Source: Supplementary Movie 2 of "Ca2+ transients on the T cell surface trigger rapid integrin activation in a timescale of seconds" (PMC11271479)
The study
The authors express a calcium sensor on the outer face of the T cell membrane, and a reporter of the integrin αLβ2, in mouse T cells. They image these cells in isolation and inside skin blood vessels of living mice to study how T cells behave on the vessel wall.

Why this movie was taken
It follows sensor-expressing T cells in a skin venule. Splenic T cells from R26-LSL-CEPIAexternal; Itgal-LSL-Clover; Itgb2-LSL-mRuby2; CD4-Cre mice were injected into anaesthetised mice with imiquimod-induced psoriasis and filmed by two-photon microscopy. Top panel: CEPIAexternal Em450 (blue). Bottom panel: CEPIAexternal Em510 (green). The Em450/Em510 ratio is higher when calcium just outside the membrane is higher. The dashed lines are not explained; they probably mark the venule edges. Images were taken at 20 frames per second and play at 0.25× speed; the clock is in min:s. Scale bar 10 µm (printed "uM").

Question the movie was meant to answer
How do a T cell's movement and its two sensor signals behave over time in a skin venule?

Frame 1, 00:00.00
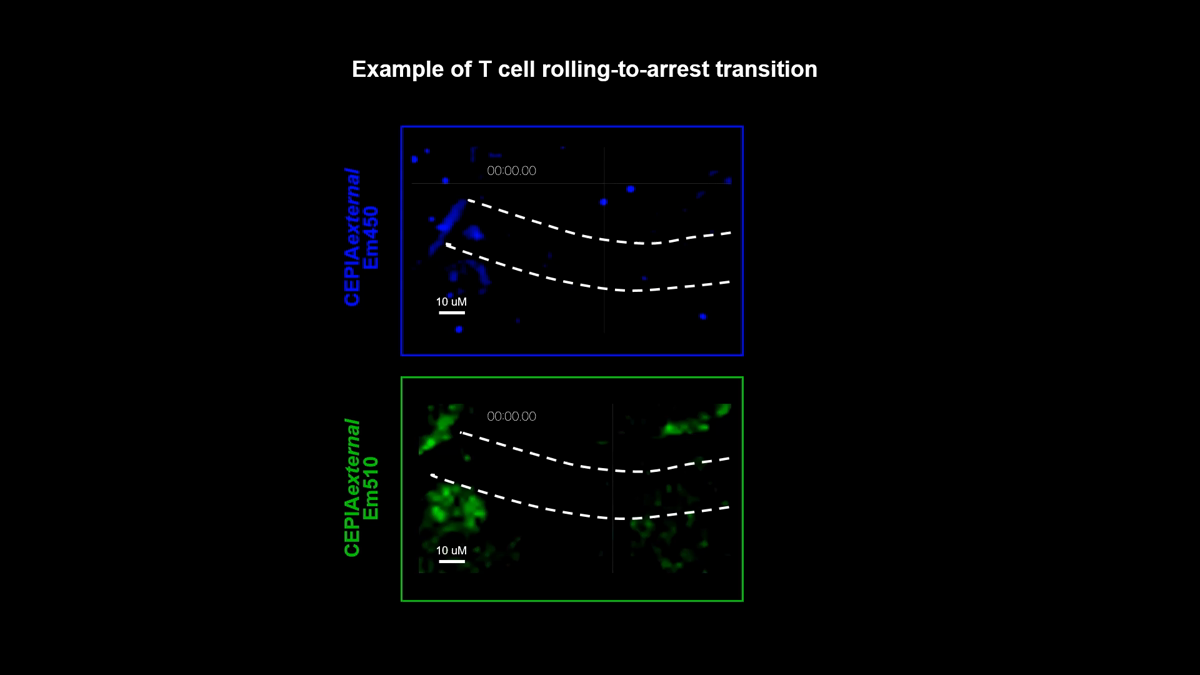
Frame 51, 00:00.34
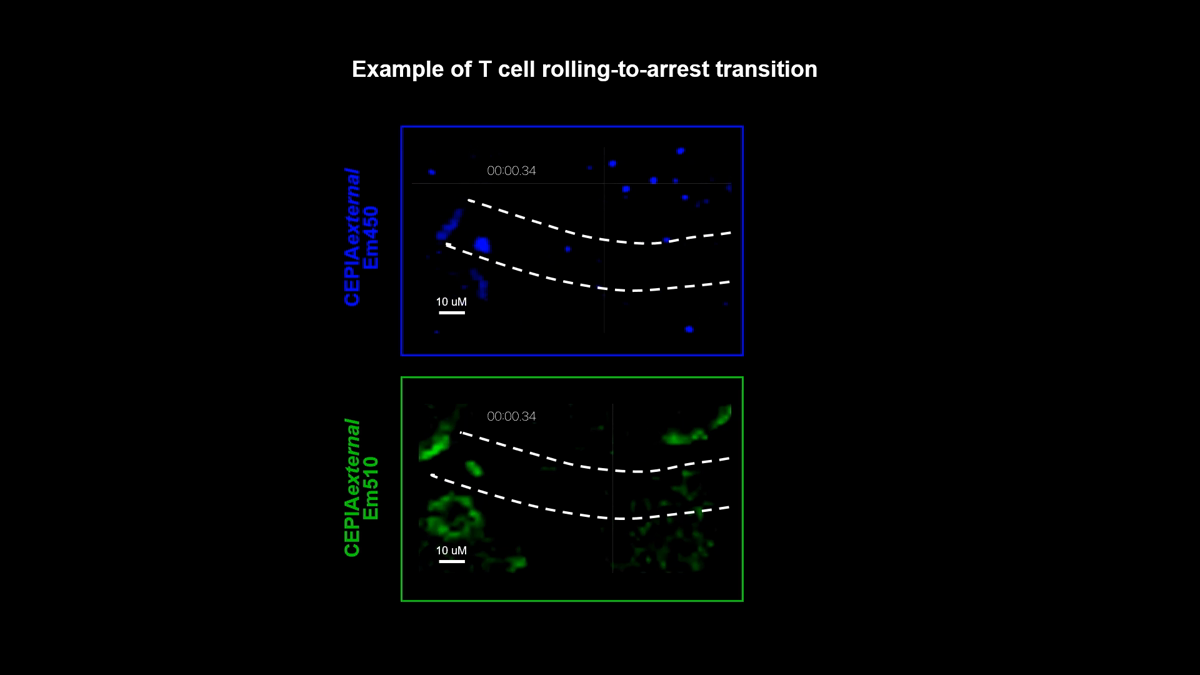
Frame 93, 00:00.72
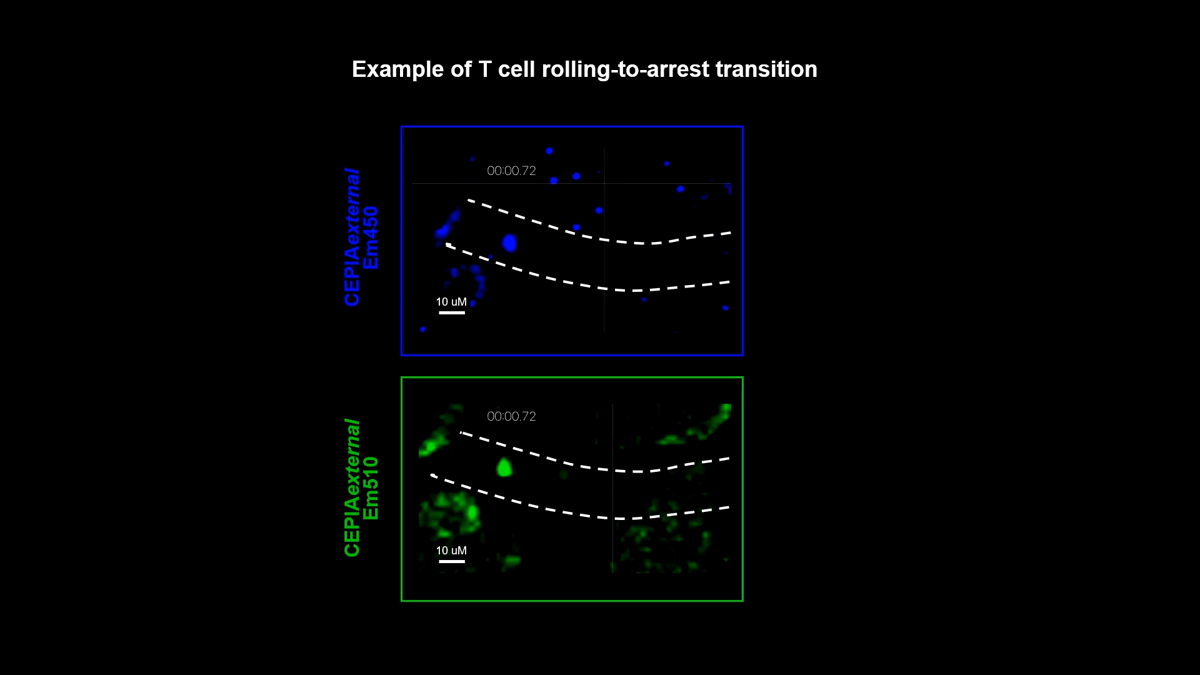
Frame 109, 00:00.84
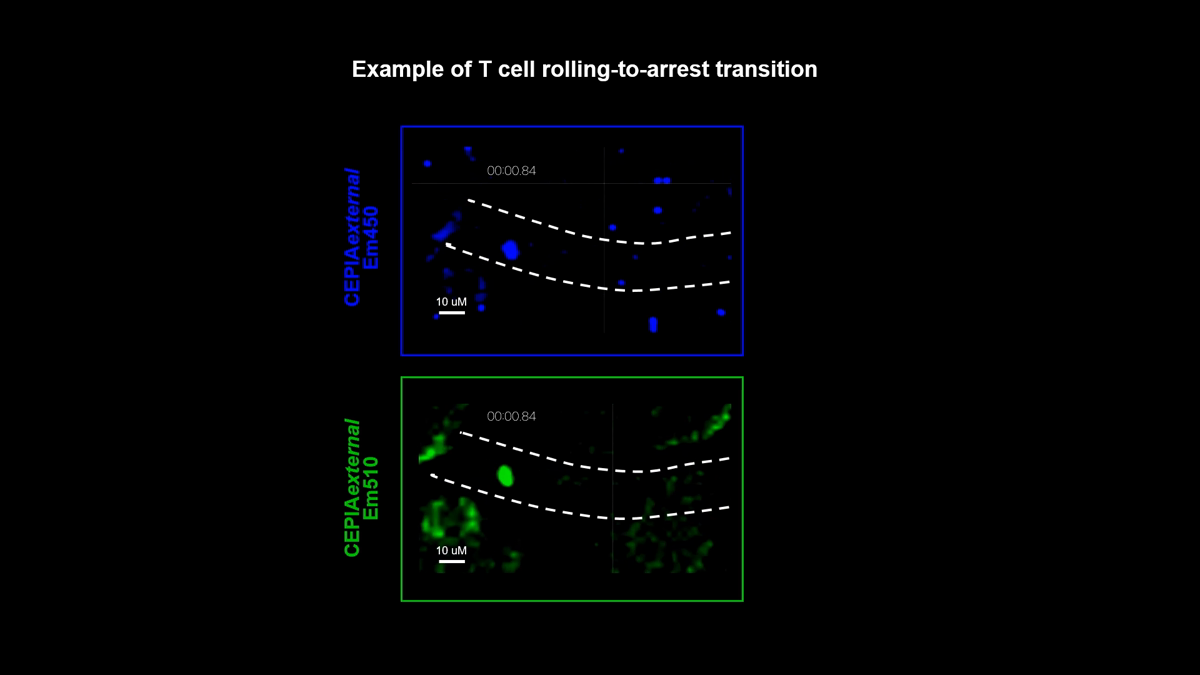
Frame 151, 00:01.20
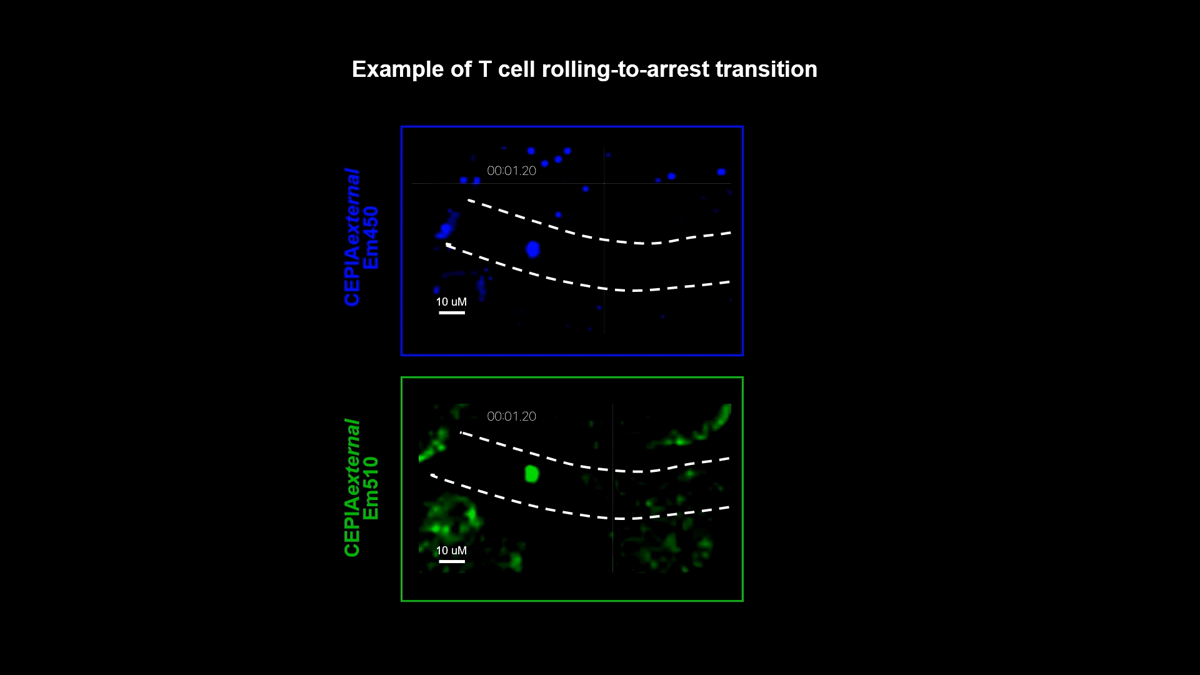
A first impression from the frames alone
Em510 switches on within about 0.4-0.6 s in a cell already visible in Em450. The body is visible in Em450 at frames 1-21 with only a speck of Em510. By frames 51-82 it is a strong compact Em510 cell, while Em450 gains less. Tissue Em510 does not brighten with it. Because the Em450/Em510 ratio reports calcium, a rapid fall in surface calcium at or just after capture would fit, earlier than a change tied to arrest. This is inference. The cell is also dim and irregular in Em450 at first, so it may be entering focus, with the two channels thresholded differently. A colour-dependent focal offset, overlap with nearby tissue or Clover could also contribute.

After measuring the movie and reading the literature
Green signal appears abruptly in a rolling cell
In one filmed T cell rolling along a skin venule, the green sensor light appears within about 0.2 seconds in a cell already seen in blue, but blue brightens too and both colours are clipped for display, so this movie cannot show that calcium at its surface fell.

A T cell rolling in an inflamed skin venule carries a sensor whose blue light should fall and green light rise when calcium outside the membrane drops. In this movie one cell is visible in blue at the start, and green switches on shortly after.

The pixels confirm that. Displayed green stays at 2-6k until 0.15 s and reaches 39k by about 0.37 s. Nearby tissue does not brighten with it. This is one cell in one movie.

The cause is untested: raw intensities, z-stacks and a calcium-insensitive sensor are not available. One check went against my own reading. If simple focus change drove the step, later fluctuations should show green reacting steeply to blue; they move almost equally (log slope 1.0-1.3).

Still, calcium alone does not fit. In vitro, a calcium drop raises green by about a third and lowers blue by 10-13% (Supplementary Fig. 3a), and the sensor ratio spans less than twofold (Fig. 2f). Here blue rises at least 1.43-fold and clips as green appears, while the displayed quotient changes tenfold. Blue must share a common rise with green. The cell's blue edge sharpens over the same frames, and tissue shifts about 2 um at the first rising image, though brightness confounds the first and similar smaller shifts occur elsewhere. The displayed quotient is then no lower at arrest (1.26) than at 0.5-1 s (1.24), with 1.82 between.

I conclude, at about 60%, that the cell enters the imaged plane and green crosses a display black level. A modest calcium fall hidden beneath this, or a focal offset between colours, is not excluded.

Movie 1 shows blue before green at 5 of 6 objectively matched sites; the sixth shows green first. Lags where both onsets are seen are about 7-32 s (4 sites), so the order partly repeats and the sub-second speed cannot be tested. This corrects my earlier hand-paired count of 7 of 8. Movie 3 has no sensor.

The paper already describes the event: its legend says green appears at the beginning and gradually increases until arrest, and Fig. 8c shows blue, then green. Fig. 8c is attributed to this movie but spans 57 s against a 6 s clock, and blue shrinks there but grows here; I could not resolve this. The nearest other work I opened concerns calcium influx at neutrophil arrest and depth-distorted intravital calcium ratios. What is left is a caution about reading ratios from this movie, not a new biological result.

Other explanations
1. Real surface calcium fall at or just after capture, amplified by the Em510 black level: about 20% as main cause, and a smaller hidden contribution is possible. For: the Em450-first order, the authors' reading, Fig. 8c-d, and the failure of the co-fluctuation test to reproduce the step. Against: Em450 rises rather than falls; the mean ratio in Fig. 8d takes about 12 s to go from 1.0 to 0.7; the displayed quotient at arrest (1.26) equals that at 0.5-1 s (1.24), though clipping weakens this. Capture itself is not seen.
2. Colour-dependent focus, scattering or detection offset: about 15% as main cause. Depth-dependent loss distorts two-photon ratios in bone. Untested here.
3. Clover light in Em510: under 5% alone. Supp. Fig. 2c (legend read) tests lifetime in vitro, not this.
4. Overlap with nearby tissue: under 1%; cell and bar are separate.

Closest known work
Nearest, opened: PMC11271479 (the source). Same event, described as gradual and read as a surface calcium drop. Left as new: only the abruptness of the displayed step in one cell and the display caveats.
PMC3392659 (opened by passages): Orai1 calcium influx in neutrophil rolling-to-arrest; same step, but neutrophils and calcium inside the cell.
PMC8770570 (opened by passages): intravital two-photon extracellular calcium ratios distorted by depth unless corrected; same measuring problem, bone marrow and other probes.
Abstracts only, not opened: PMC7187339 and PMC7318612 (motion artefacts in multiphoton imaging), PMC5747524 (T cell cytosolic calcium reporter mouse).

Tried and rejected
First Em510 track lost the cell; redone in a check. My first Movie 1 count (7 of 8) used hand-picked pairs, at least one wrong (site 3 paired different places) and one doubtful; replaced by 5 of 6 in a check. Frame 293 looked like a natural out-of-focus control, but a wider window shows the cell jumped: Em450 60k (neighbours 51-70k), Em510 34k (28-50k). The co-fluctuation model does not reproduce the step (calculation mine). Edge width is confounded by brightness and clipping. Cell offset between panels was not used because crops and probably scales differ.

